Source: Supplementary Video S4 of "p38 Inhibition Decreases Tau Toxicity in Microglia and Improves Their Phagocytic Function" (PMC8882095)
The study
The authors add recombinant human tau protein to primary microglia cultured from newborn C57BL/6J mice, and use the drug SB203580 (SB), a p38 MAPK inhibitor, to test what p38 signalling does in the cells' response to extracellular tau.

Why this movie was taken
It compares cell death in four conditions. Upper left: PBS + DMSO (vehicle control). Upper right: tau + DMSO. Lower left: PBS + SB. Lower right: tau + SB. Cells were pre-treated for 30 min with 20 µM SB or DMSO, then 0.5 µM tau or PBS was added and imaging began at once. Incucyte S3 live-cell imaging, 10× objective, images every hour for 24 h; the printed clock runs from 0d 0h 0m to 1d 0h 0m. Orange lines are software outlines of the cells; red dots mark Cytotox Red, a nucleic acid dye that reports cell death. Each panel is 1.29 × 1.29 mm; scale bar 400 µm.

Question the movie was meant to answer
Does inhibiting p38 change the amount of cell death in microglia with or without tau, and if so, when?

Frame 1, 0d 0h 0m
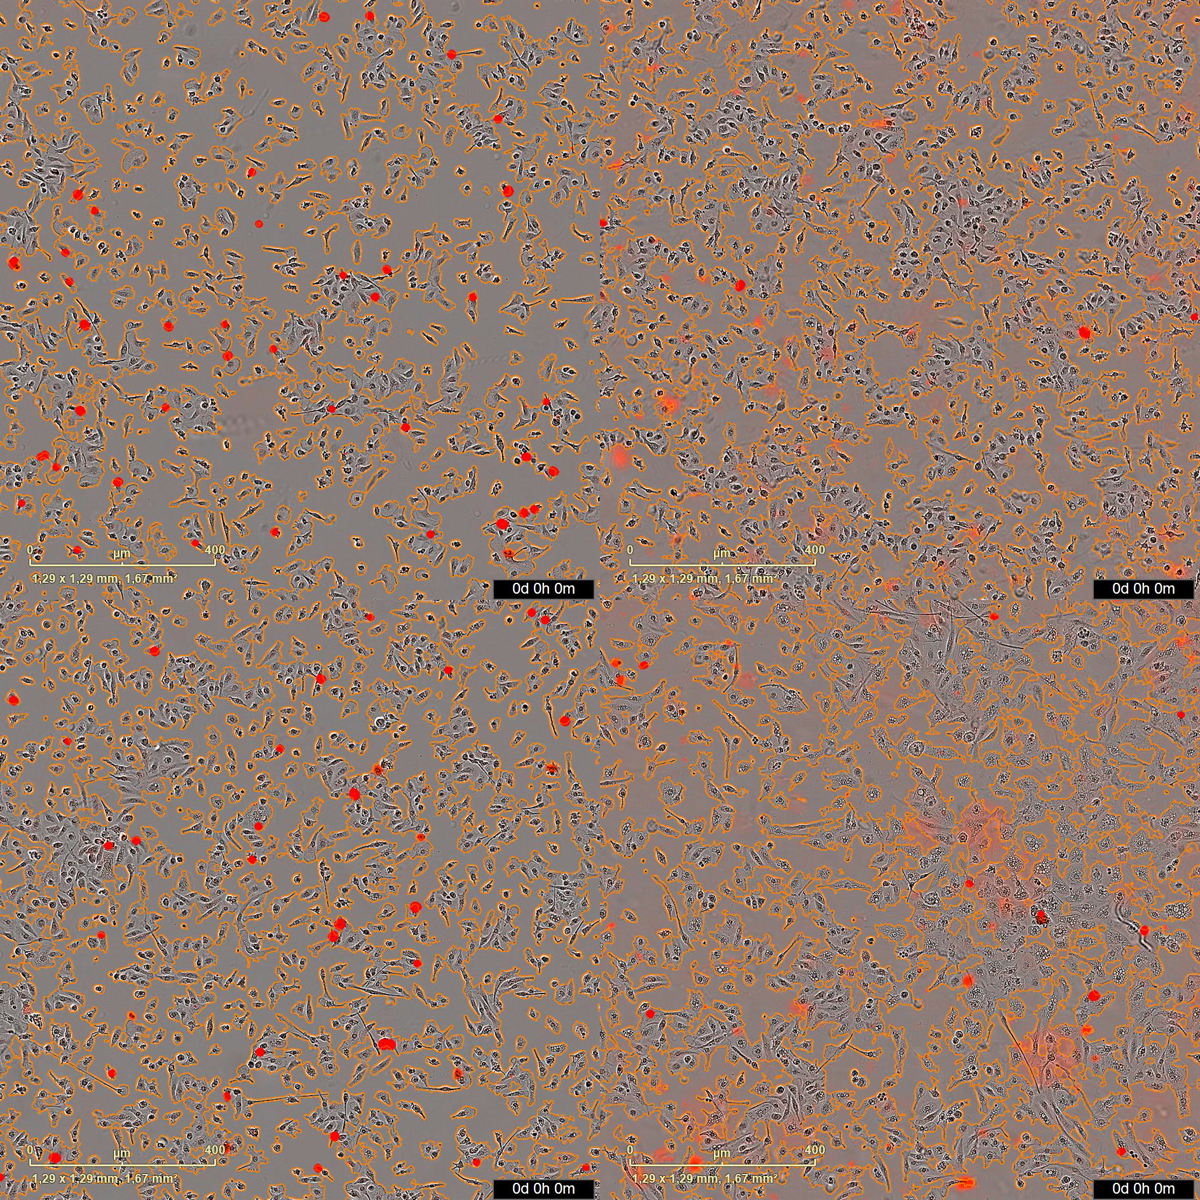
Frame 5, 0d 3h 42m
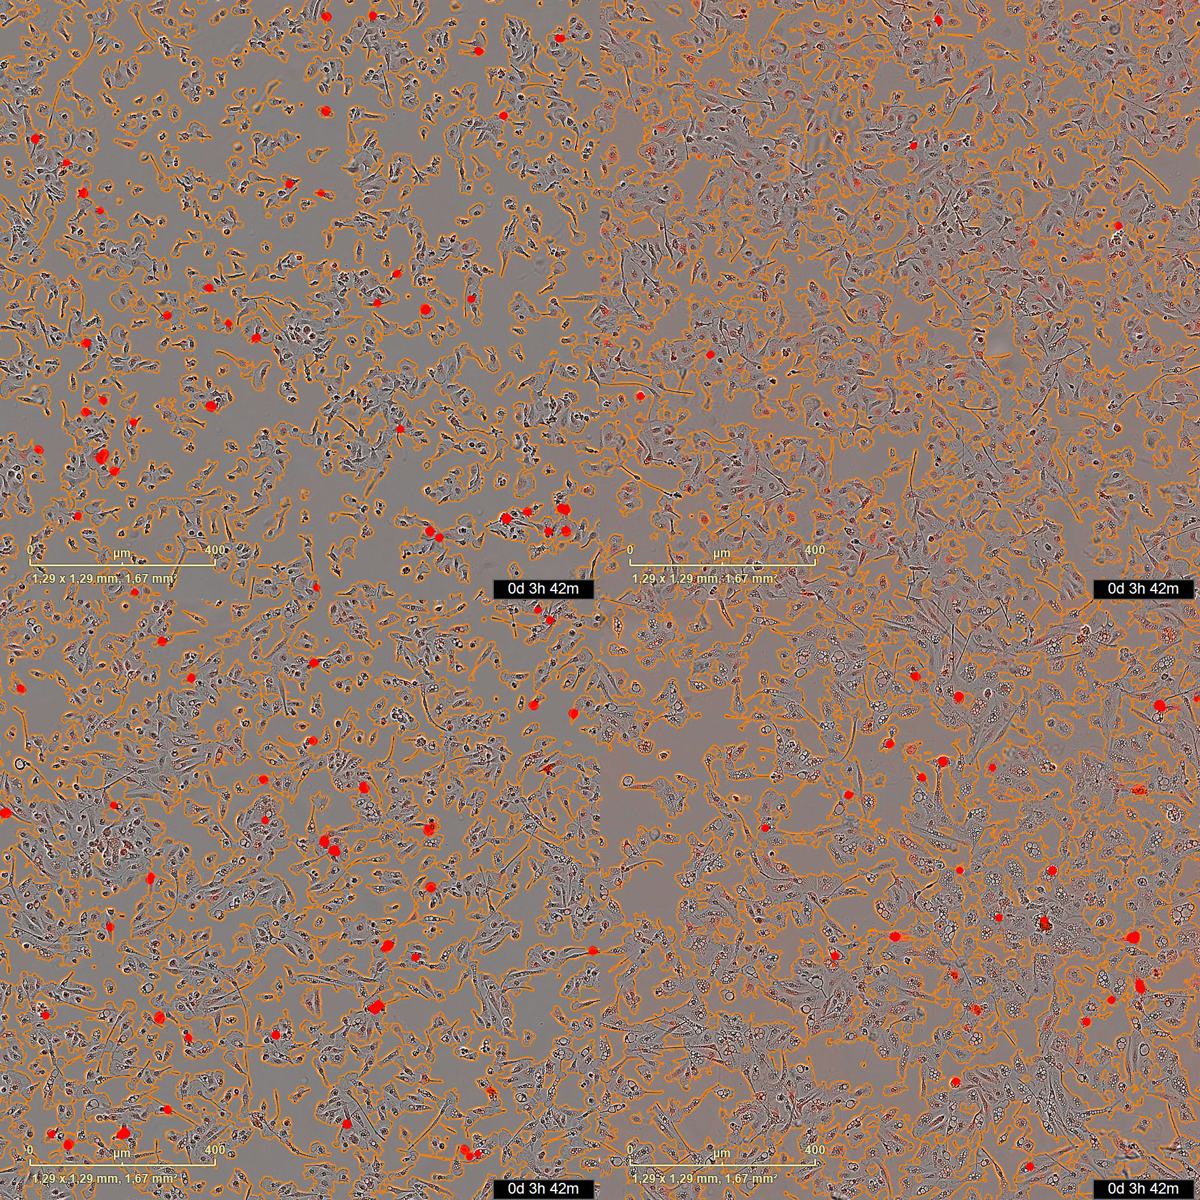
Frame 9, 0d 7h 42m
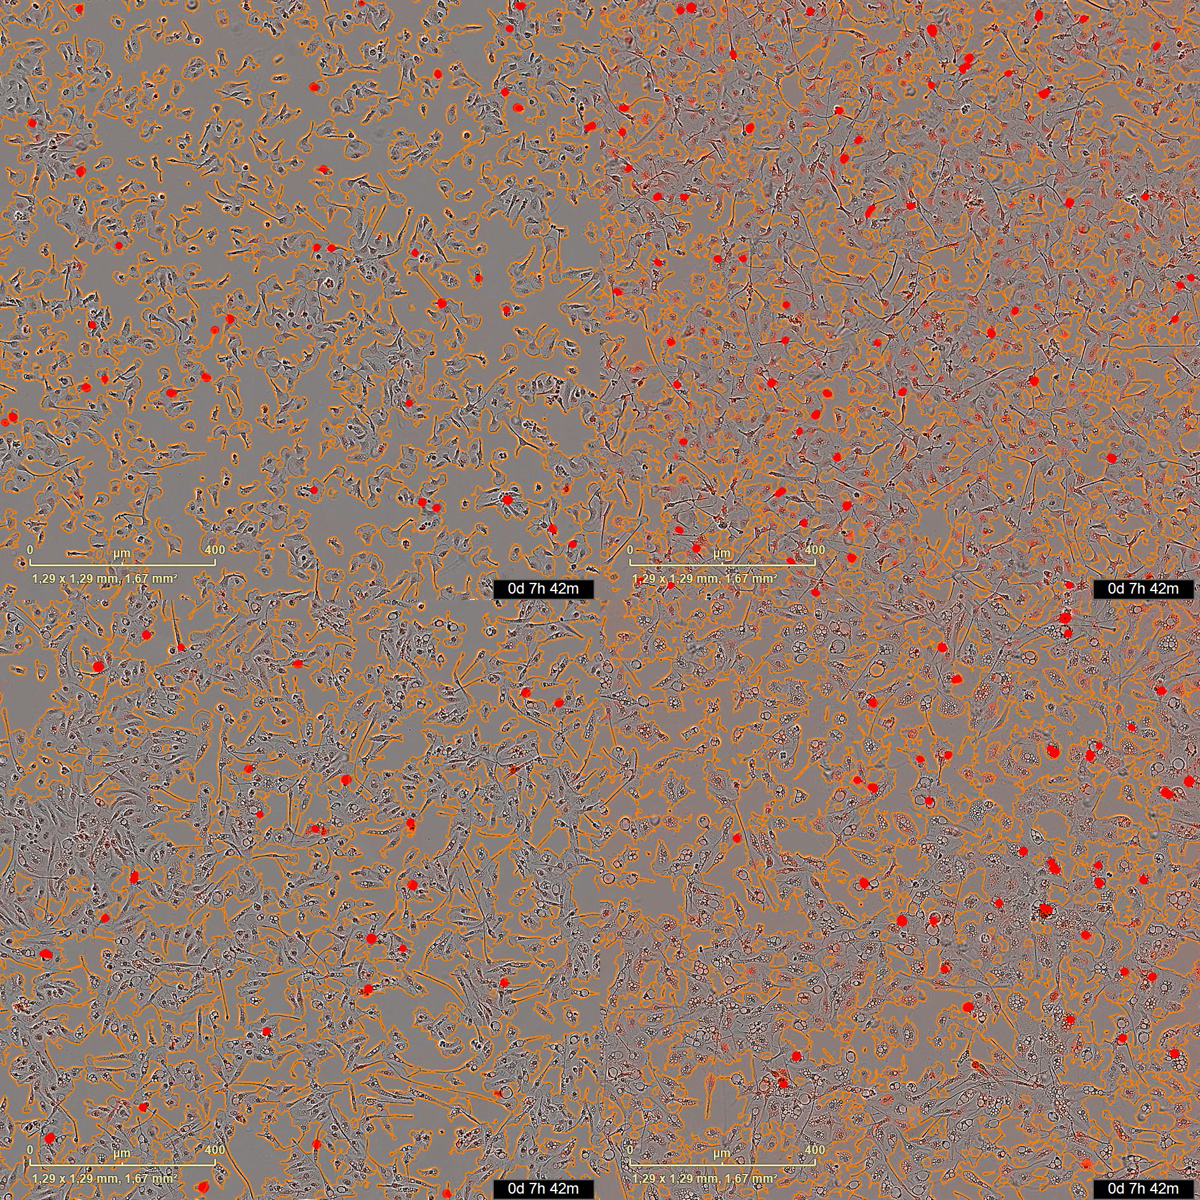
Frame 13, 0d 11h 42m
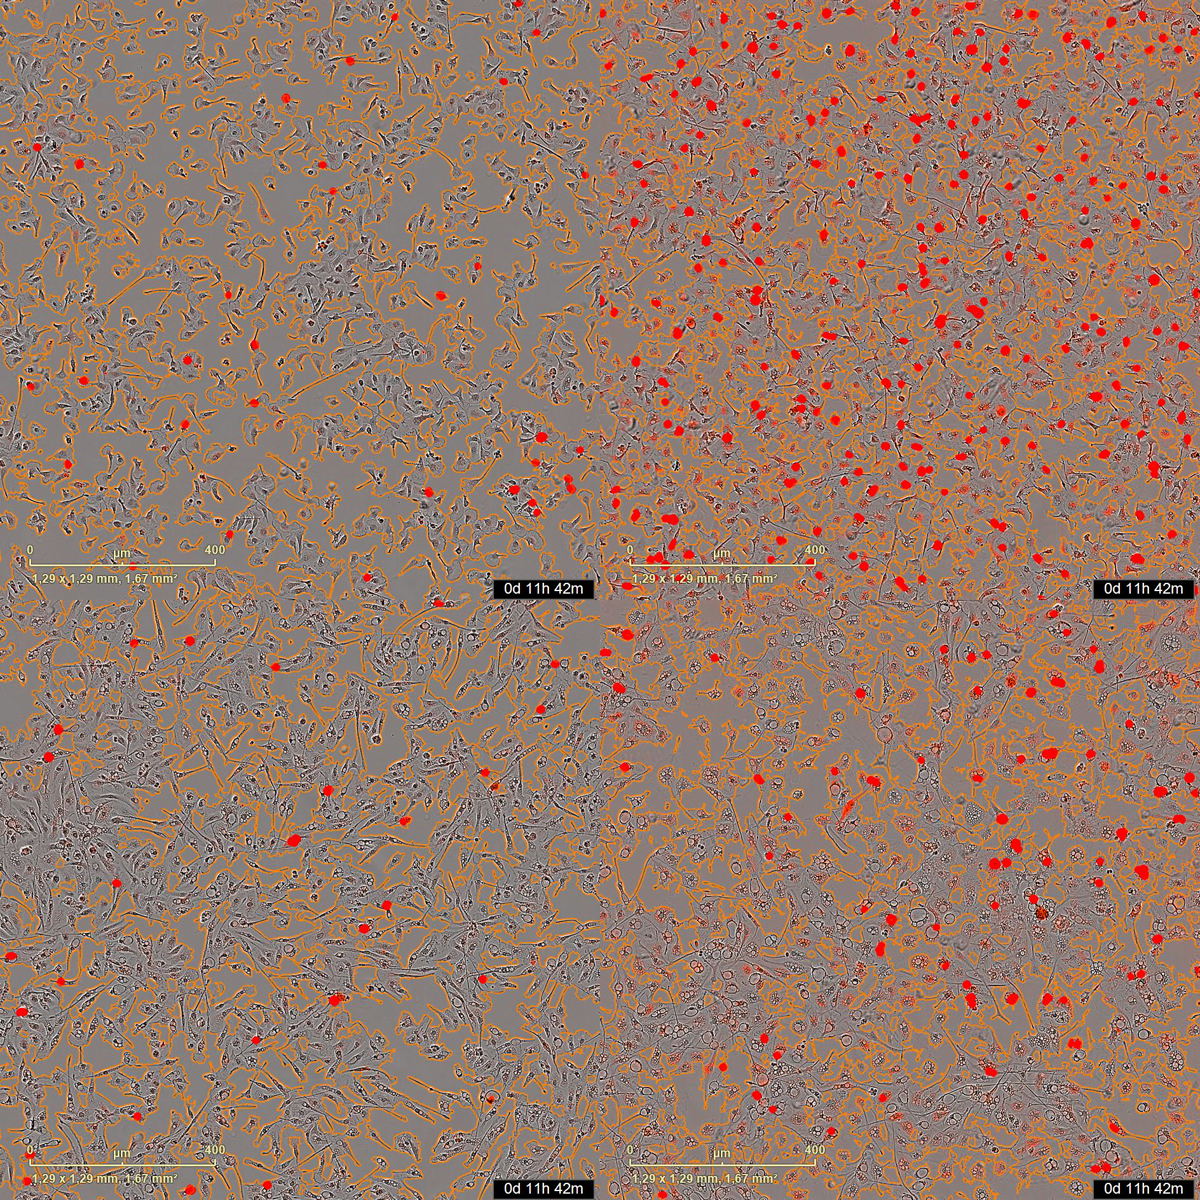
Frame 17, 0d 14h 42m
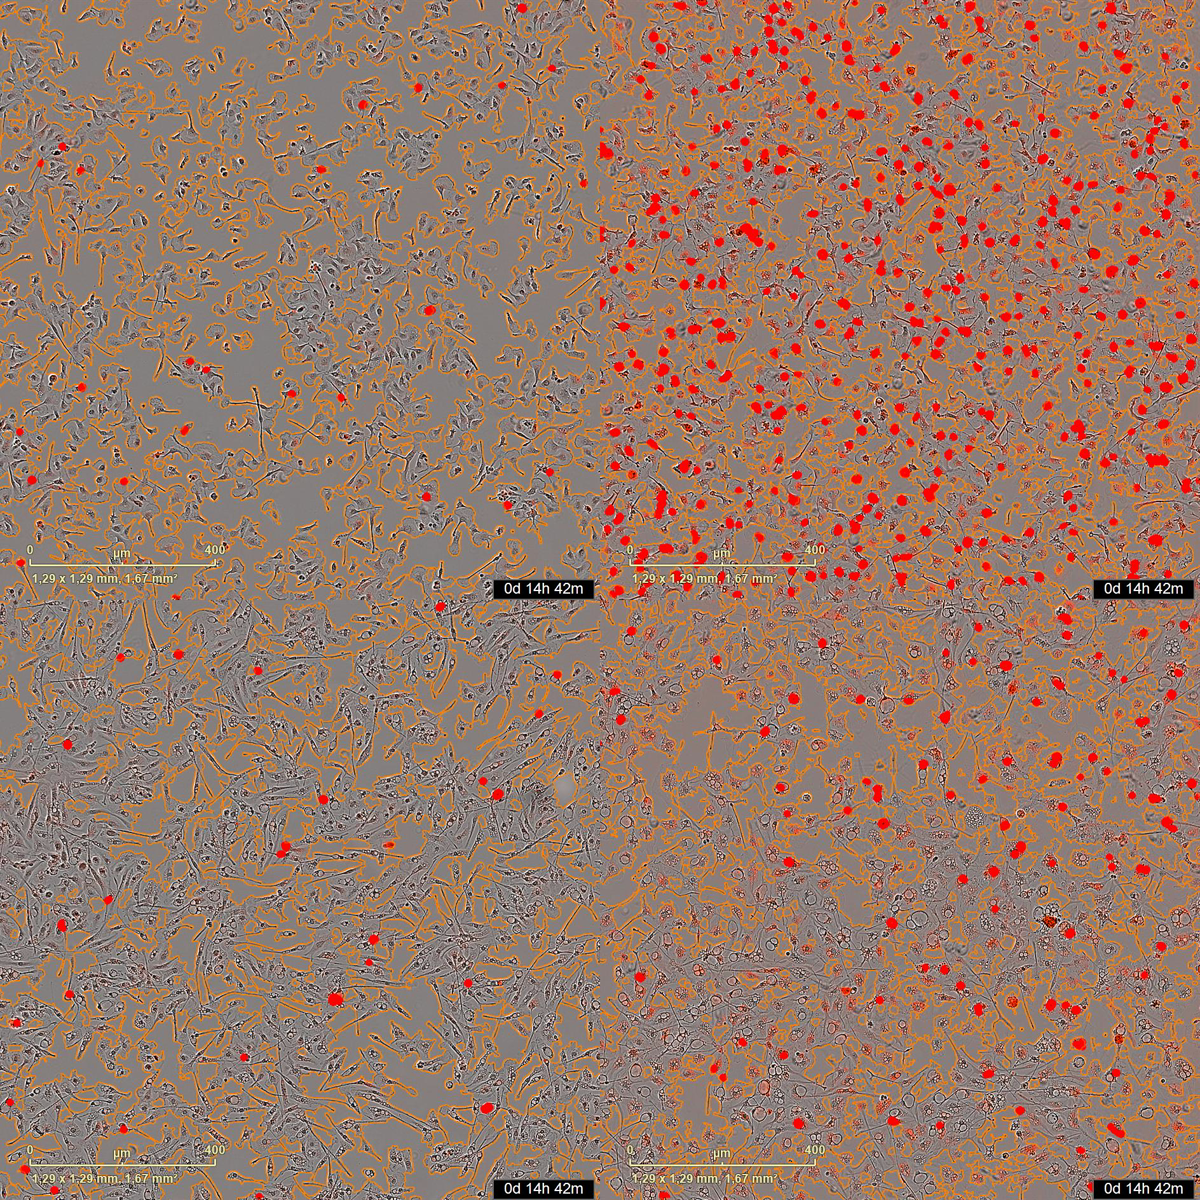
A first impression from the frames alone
SB appears to bring some tau-associated deaths forward while preventing the later, larger wave. Seen: tau + SB accumulates dye-positive cells from about 2 to 5 h, while tau + DMSO stays near or below ten until about 6 h. The order then reverses. PBS + SB shows no matching early rise, so neither the drug nor its vacuoles alone explains it. Inference: there may be two death routes, an early one in cells where tau load meets blocked endolysosomal trafficking, and a later one that needs an SB-sensitive kinase. A simple uniform protection would not give crossing curves. The endpoint alone would hide the early cost.

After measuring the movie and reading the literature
Early deaths under SB are one patchy field
The early extra dye-positive cells in the tau-plus-inhibitor panel are visible, but nearly all lie in one half of a single field and the paper's averaged counts show no matching early surge, so the movie does not show that the inhibitor brings some deaths forward.

Tau kills many microglia late in the day, and blocking p38 with SB lowers that toll. The first reader saw the SB panel lead at first and proposed an early death route. The tests that would settle this (the other images of each well, replicate movies, other inhibitors) are not in the files, so what follows is one field per condition plus the paper's averages.

The crossing is in the pixels. Bright dye-positive objects at frame 6 (4 h 42 min) number 35 in tau+SB and 18 in tau+DMSO, or 31 and 5 with a stricter size limit; the order reverses by frame 9, and neither PBS panel rises.

It is, however, a patch. Of the objects new at frames 4-6, 29 of 32 lie in the right half, and at frame 6 the halves hold 5 and 26. The left half, with the same drug and tau, resembles tau+DMSO. The affected half had more cell-covered area from frame 1 and red aggregates nearby at time zero, but cover differs too little to be the whole cause.

The comparison panel is also a poor zero. In 3 of 3 movies the tau panels show 2-7 bright objects at frame 2 and the PBS panels 39-65, yet the authors' counts for tau wells start near PBS.

The paper provides replicates. In Fig. 5E, averaged over three experiments, tau+SB stays near 30/mm2 at 1-5 h, close to PBS+SB, with tau+DMSO 4-8/mm2 lower until they cross near 6 h. That is mostly an offset shared with the SB control and not a surge. Flow cytometry at 6 h gives about 33% dead in tau+SB and in PBS+SB, and about 63% in tau+DMSO.

Some results go against my reading. The right-half excess persists at a lower brightness cut-off (35 against 18), even though the whole-field excess does not (41 against 47). In most of 27 before/after pairs an attached cell, often vacuolated, stood at or near the spot an hour earlier, so real dye entry there is likely. Tau+DMSO is itself mildly uneven at frame 9. A small early excess in the mean is not excluded.

SB203580 is known to vacuolate cells through PIKfyve with little added death in 24 h in cancer lines (also). Whether swollen endolysosomes plus tau killed cells in this patch is untested, as is earlier unmasking of corpses through faster tau uptake.

Conclusion: the early lead is seen in one half of one field; the two-route interpretation is not supported.

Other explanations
Rivals can overlap, so likelihoods do not sum to one.
1. Early death route specific to SB plus tau (first reader). For: bright crossing in 1 of 1 field; PBS+SB flat; vacuolated cells near new red objects. Against: near absent in the left half (5 objects), no surge in the mean of 3, no cost in 6 h flow. About 8%. No caspase, RIPK1 or gasdermin readout exists.
2. Unmasking: tau limits dye labelling, and faster tau uptake under SB (Fig. 6A; Fig. S4) uncovers corpses sooner. For: few bright objects at frame 2 in 5 of 5 tau panels; tau+SB reaches 35-41, near the PBS level. Against: clear unstained corpses were not evident at most spots among 27 pairs; does not predict a half field; the published counts start near PBS in tau wells. About 15% as a contributor.
3. Steady SB or plating offset. For: in Fig. 5E PBS+SB lies about 6/mm2 above PBS+DMSO early, an offset similar to tau+SB v tau+DMSO. Against: does not explain the rise in this field. About 70% as the reason the published mean curves cross.
4. Repeated frames: only 28/29 repeat; others differ by 26-42 grey levels. Rejected.

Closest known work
PMC8882095 (source; passages, figures and supplement opened): nearest; same wells averaged, late protection, a small early offset plotted but not discussed, and 6 h flow showing protection. PMC10803372 (passages opened): SB203580 vacuolates cancer cells by PIKfyve inhibition plus p38, with no substantial rise in death over 24 h; no tau, no microglia. PMC3154272 (passages opened): SB202190 and SB203580 vacuoles are off target; no tau. PMC10319744 (abstract only, not opened): tau-stimulated microglia, TLR4-NLRP3-caspase-1 and neuron loss; no SB time course. Left as new: only a half-field early cluster in 1 field, which is not established as a drug effect. I found no paper reporting SB advancing tau-linked microglial death in the searches made.

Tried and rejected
Bright and local-contrast detectors, whole field and by halves. Threshold alone as explanation: rejected, since the right-half excess survives cut-offs 60 and 40. Duplicated frames. Background tint: 18-22 in both tau panels early, so it cannot separate them. Density as sole cause: 0.70 v 0.81 is too small for 5 v 26. Pure corpse unmasking: not supported by galleries of 12 and 27 objects, though identity across hourly frames is uncertain. Search for tau-dye interference: nothing relevant.

